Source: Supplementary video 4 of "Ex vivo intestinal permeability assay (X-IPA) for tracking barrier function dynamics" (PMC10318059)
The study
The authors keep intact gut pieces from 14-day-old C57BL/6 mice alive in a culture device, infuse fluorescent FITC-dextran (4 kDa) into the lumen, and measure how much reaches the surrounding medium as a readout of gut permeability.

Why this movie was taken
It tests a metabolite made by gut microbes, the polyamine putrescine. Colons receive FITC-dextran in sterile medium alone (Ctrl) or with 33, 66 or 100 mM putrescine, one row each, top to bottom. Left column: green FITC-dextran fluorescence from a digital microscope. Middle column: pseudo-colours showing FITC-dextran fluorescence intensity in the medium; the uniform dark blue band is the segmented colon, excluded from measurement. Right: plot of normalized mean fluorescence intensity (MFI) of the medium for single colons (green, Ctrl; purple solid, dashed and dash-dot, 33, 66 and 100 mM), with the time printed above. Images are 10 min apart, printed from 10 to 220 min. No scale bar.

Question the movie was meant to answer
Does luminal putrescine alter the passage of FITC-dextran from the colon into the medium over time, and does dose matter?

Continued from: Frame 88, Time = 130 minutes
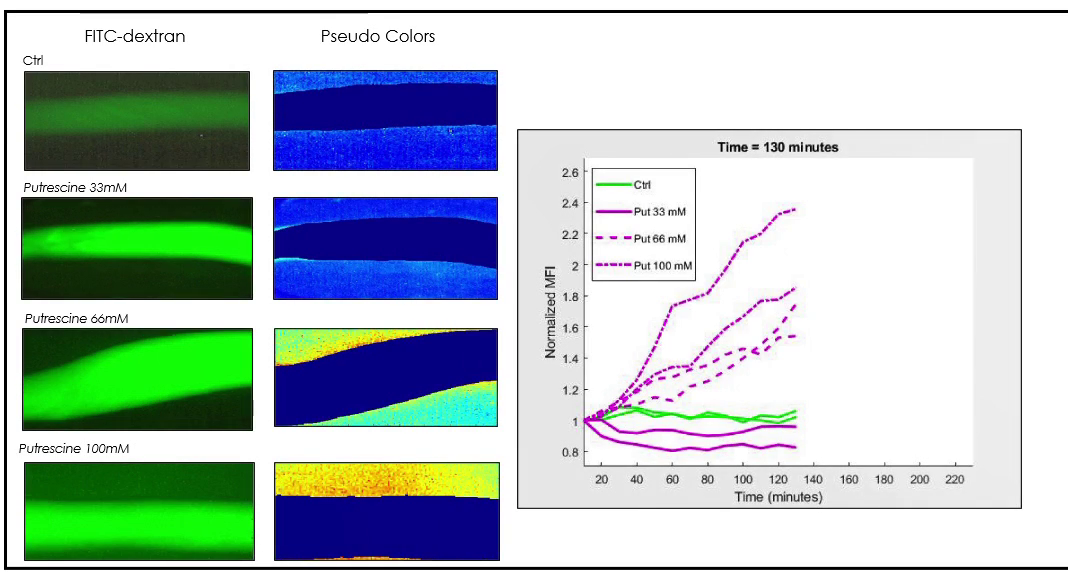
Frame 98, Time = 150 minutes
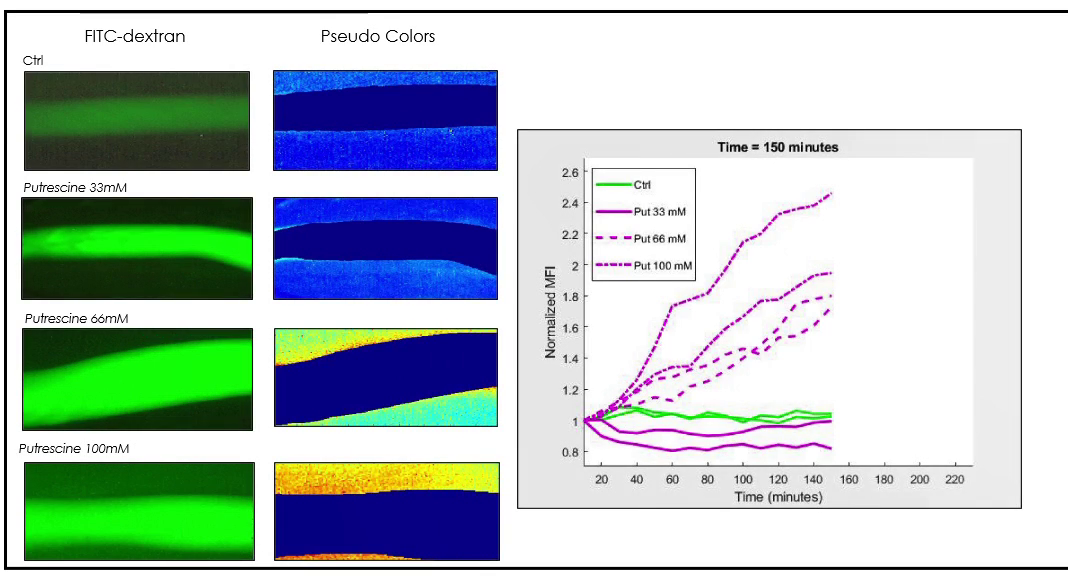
The high-dose colons keep leaking, but the lead in rate passes between tissues. The 66 mM colon that surged earlier slows to about 1.80 times its start, while its partner flattens no longer and climbs from about 1.54 to 1.73. Its surge was therefore a burst rather than the sustained late acceleration I suggested. The 100 mM colons alternate too, one pausing and then reaching about 2.46 while the other rises early and slows near 1.95. Junctions or epithelial patches may open unevenly over time, though mixing could produce the same steps.

Around the displayed 100 mM colon, tracer strengthens on both sides as a slight bend exposes more medium, supporting broad leakage, with glare possible. The 66 mM colon's dim end refills, yet its one-sided tracer excess persists.

One 33 mM trace has crept from about 0.90 at 80 minutes to nearly 1.0. Slow leak may be replacing dispersed stray tracer, so my "no net leak" was too firm; its partner stays near 0.82 and controls near 1.03.

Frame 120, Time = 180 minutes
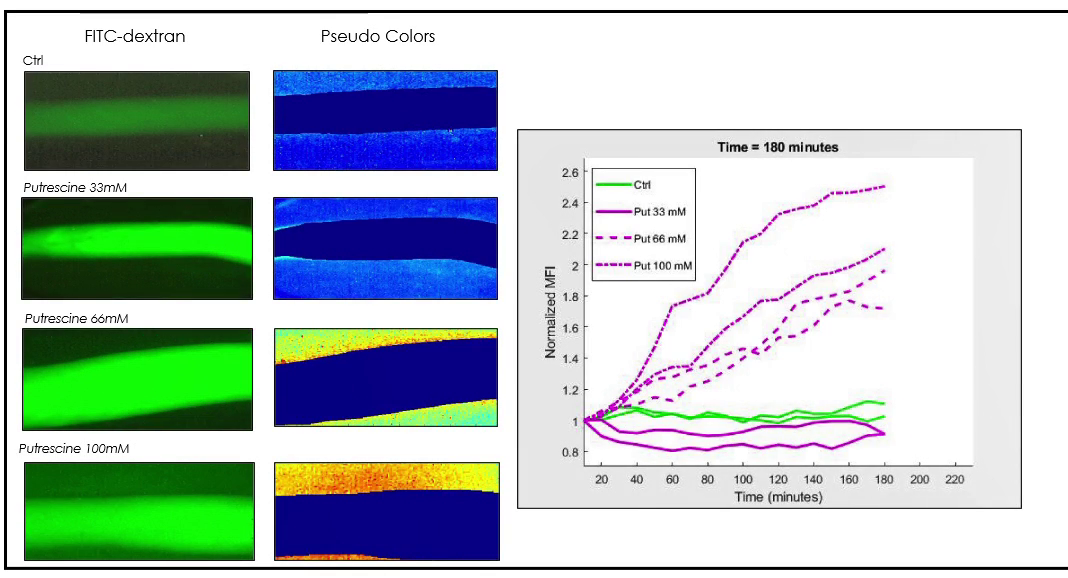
The leakiest 100 mM colon has almost stopped adding dextran to its medium, gaining only about 0.04 over 30 minutes to reach 2.50 times its start. This is its longest slowdown so far. The displayed 100 mM colon, whose medium follows this curve, now dims visibly toward one end of its lumen, so a shrinking gradient seems as likely as another pause; flow along the tube or tracer leaving the measured strip could also contribute, and resealing is unproven. The second 100 mM colon and one 66 mM colon instead speed up, to about 2.10 and 1.96, so their barriers still leak. The other 66 mM trace peaks near 1.77, then slips to 1.72.

The displayed 66 mM colon straightens, probably through muscle activity, while tracer stays enriched along one wall, though the opposite side is catching up. At 100 mM the excess gathers beside the middle of the wall, again suggesting uneven leakage or mixing.

The 33 mM traces converge near 0.91, one falling from 1.0 and the other rising from 0.82, which weakens my slow-leak reading of the first. The medium around the displayed 33 mM colon brightens, in line with the rising trace. One control reaches about 1.11, perhaps basal leak or drift, still far below the high doses.

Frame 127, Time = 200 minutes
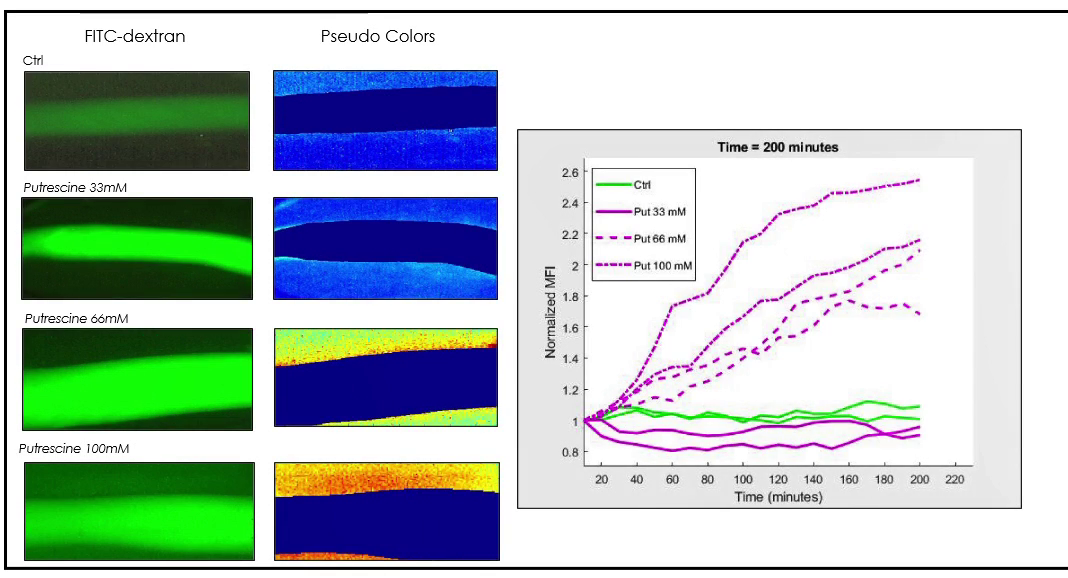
One 66 mM colon is now the fastest-leaking tissue, its medium rising from about 1.96 to 2.10 times its start and nearly matching the second 100 mM colon, which pauses and then reaches about 2.16. The displayed 66 mM colon is probably this one. Its tracer strengthens on the formerly weaker side until both sides are nearly equal, while the richer side stays level, so dextran is spreading around the tissue or leaking from more of its wall; the colon also shifts slightly. Its partner recovers briefly, then falls to about 1.68, as if tracer is dispersing faster than new leak replaces it. Two colons at the same dose now differ by about 0.4 at both 66 and 100 mM, while the closest pair across these doses differ by less than 0.1.

The leakiest 100 mM colon creeps only to about 2.55. A slowdown lasting 50 minutes, together with further dimming of one end of the displayed 100 mM lumen, favours a shrinking gradient or dispersal over another brief pause.

The displayed 33 mM colon refills its dim end and bends at the other, probably through muscle activity, yet its group stays at about 0.90-0.96. Controls end near 1.01 and 1.09, so the earlier control rise has not continued and looks more like fluctuation than growing basal leak.

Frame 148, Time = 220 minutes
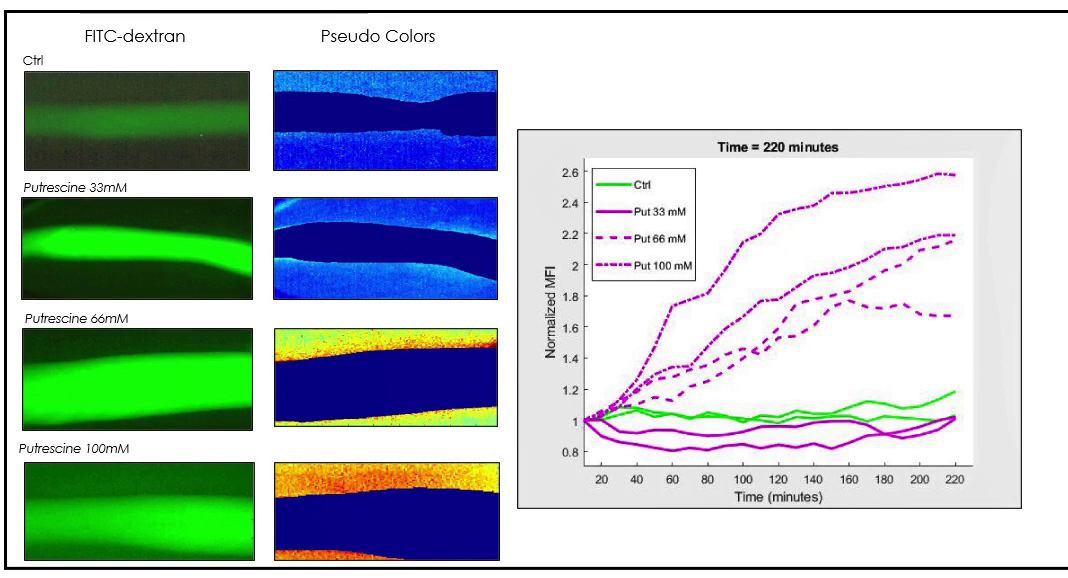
The high-dose colons have nearly stopped adding dextran to the medium. Both 100 mM traces flatten, near 2.58 and 2.19 times their start, one 66 mM trace still creeps to about 2.15, and its partner stays near 1.67. Two 100 mM tissues levelling together, while the displayed 100 mM lumen goes on dimming from one end, fits a shrinking gradient or dispersal balancing leak; resealing remains unproven.

The low-leak colons rise instead: both 33 mM traces reach about 1.01-1.03 and one control about 1.18, so I dismissed that control's rise too soon. The displayed control is probably this one, since its medium follows the same ups and downs, mainly along one side. In the authors' other experiments untreated colons also climb late, to about 1.1-1.3 times their start by 240 minutes in one series, so slow basal leak or weakening of ageing explants is plausible. Background drift remains possible, and a bright streak away from the 33 mM wall keeps brightening.

The displayed control colon pinches locally and relaxes, probably a ring contraction, suggesting that its muscle still works late in culture.

Overall, 66 and 100 mM putrescine increase dextran passage while 33 mM does not exceed control, suggesting a threshold between 33 and 66 mM. Overlap between the higher doses and only two traces per condition leave finer dose-dependence, and the mechanism, unresolved.

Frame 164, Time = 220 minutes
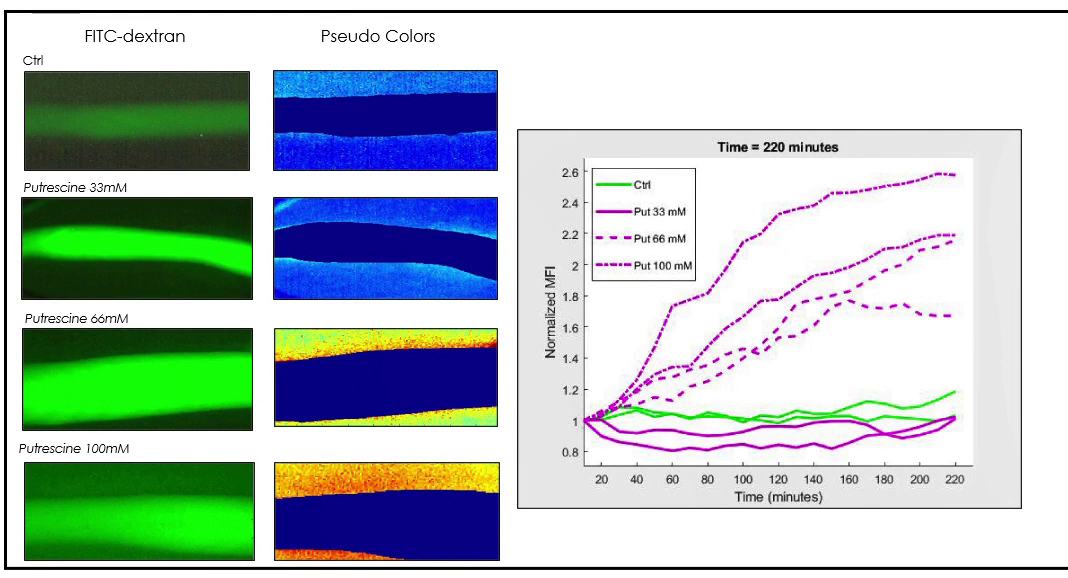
The colons show no new burst of leak here. The clock stays at 220 minutes and every curve keeps its endpoint, but the image columns advance one last step. The medium around the displayed 100 mM colon dips by about 2%, while that around the 33 and 66 mM colons is unchanged. So small a dip fits dispersal balancing leak, and one step cannot show that the barrier has resealed.

In the control colon the measured outline loses its pinch and straightens, catching up with the relaxation already visible in the lumen. A narrowing that reverses completely fits a passing contraction of circular muscle better than a lasting constriction or tear. The medium beside the wall rises only about 3%, with no plume where the pinch was, so the contraction leaves no sign of a local breach. The small gain continues the slow rise of this control, which agrees with weak basal leak, although drift could do the same.

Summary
Each colon is a living tube whose epithelium, sealed by tight junctions, confines luminal FITC-dextran. Tracer that passes the epithelium, probably between cells or through damaged patches, must diffuse across the outer wall before brightening the medium. At 10 minutes all four displayed walls hold most tracer. At 30 minutes high-dose colons and one control still overlap. By 50 minutes both 66 and 100 mM traces exceed controls, with the leakiest 100 mM colon at about 1.47 times its start. By 90 minutes the 100 mM colons reach about 1.97 and 1.59, and the 66 mM colons 1.42 and 1.32. Leak continues in uneven steps, and the 66 mM traces cross near 110 minutes. The displayed 100 mM colon follows the leakiest trace, and the displayed 66 mM colon the one that starts lower and overtakes. Most high-dose curves slow late, ending near 2.58 and 2.19 at 100 mM, and 2.15 and 1.67 at 66 mM. Controls stay near 1 until about 150 minutes, ending near 1.03 and 1.18; 33 mM colons dip below 1, then recover to about 1.01-1.03. Reversible bends and narrowings suggest that wall muscle remains active.

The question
The movie answers partly. Dextran passage rises over time at 66 and 100 mM but does not exceed control at 33 mM, so dose matters, with an apparent threshold between 33 and 66 mM. The separation starts by 50 minutes, is clear at 90 and 150, and persists at 220. It also exceeds the late rise of untreated colons in the authors' bacterial experiment, about 1.1-1.3 by 240 minutes. Dose order between 66 and 100 mM is weaker: the higher 66 mM colon nearly reaches the lower 100 mM one. Only two traces represent each condition. Luminal glare, medium mixing and different starting brightness limit precision, and no osmolarity- or pH-matched control is shown, so a specific polyamine effect and its mechanism remain unresolved. Other work cites macromolecular permeability rising at about 10 mM putrescine (PMC3911798), below the dose that is ineffective here, so any threshold probably depends on the preparation.

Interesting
1. High-dose leak is uneven in time and place: traces climb in steps, and tracer gathers beside particular stretches of wall. Around the displayed 66 mM colon it is one-sided from about 110 minutes and evens out only by about 200. Epithelial patches may fail separately. Confidence is low to moderate, because mixing and glare could mimic this. Fixable dextran with ZO-1 and cell-death staining could locate leak sites.

2. The 33 mM colons stay below controls until late. Moderate putrescine might tighten junctions, but untreated colons in the authors' ethanol and bacterial experiments also dip, to about 0.9, before rising, so dispersing stray tracer or settling of the explant is likelier. Confidence in tightening is low. More colons, lower doses, electrical resistance and sampled-medium measurements would test it.

3. The displayed 100 mM lumen dims from one end as its own curve levels off, mostly after 150 minutes. Tracer depletion could weaken the gradient. The control lumen dims too, by about 40%, but does so before 90 minutes with little leak and then holds steady, so flow, dilution or bleaching may contribute, and saturation hides any earlier loss at 100 mM. Confidence is low. Reinfusing fresh tracer while sampling lumen and medium would separate depletion from resealing: renewed leak would favour depletion.

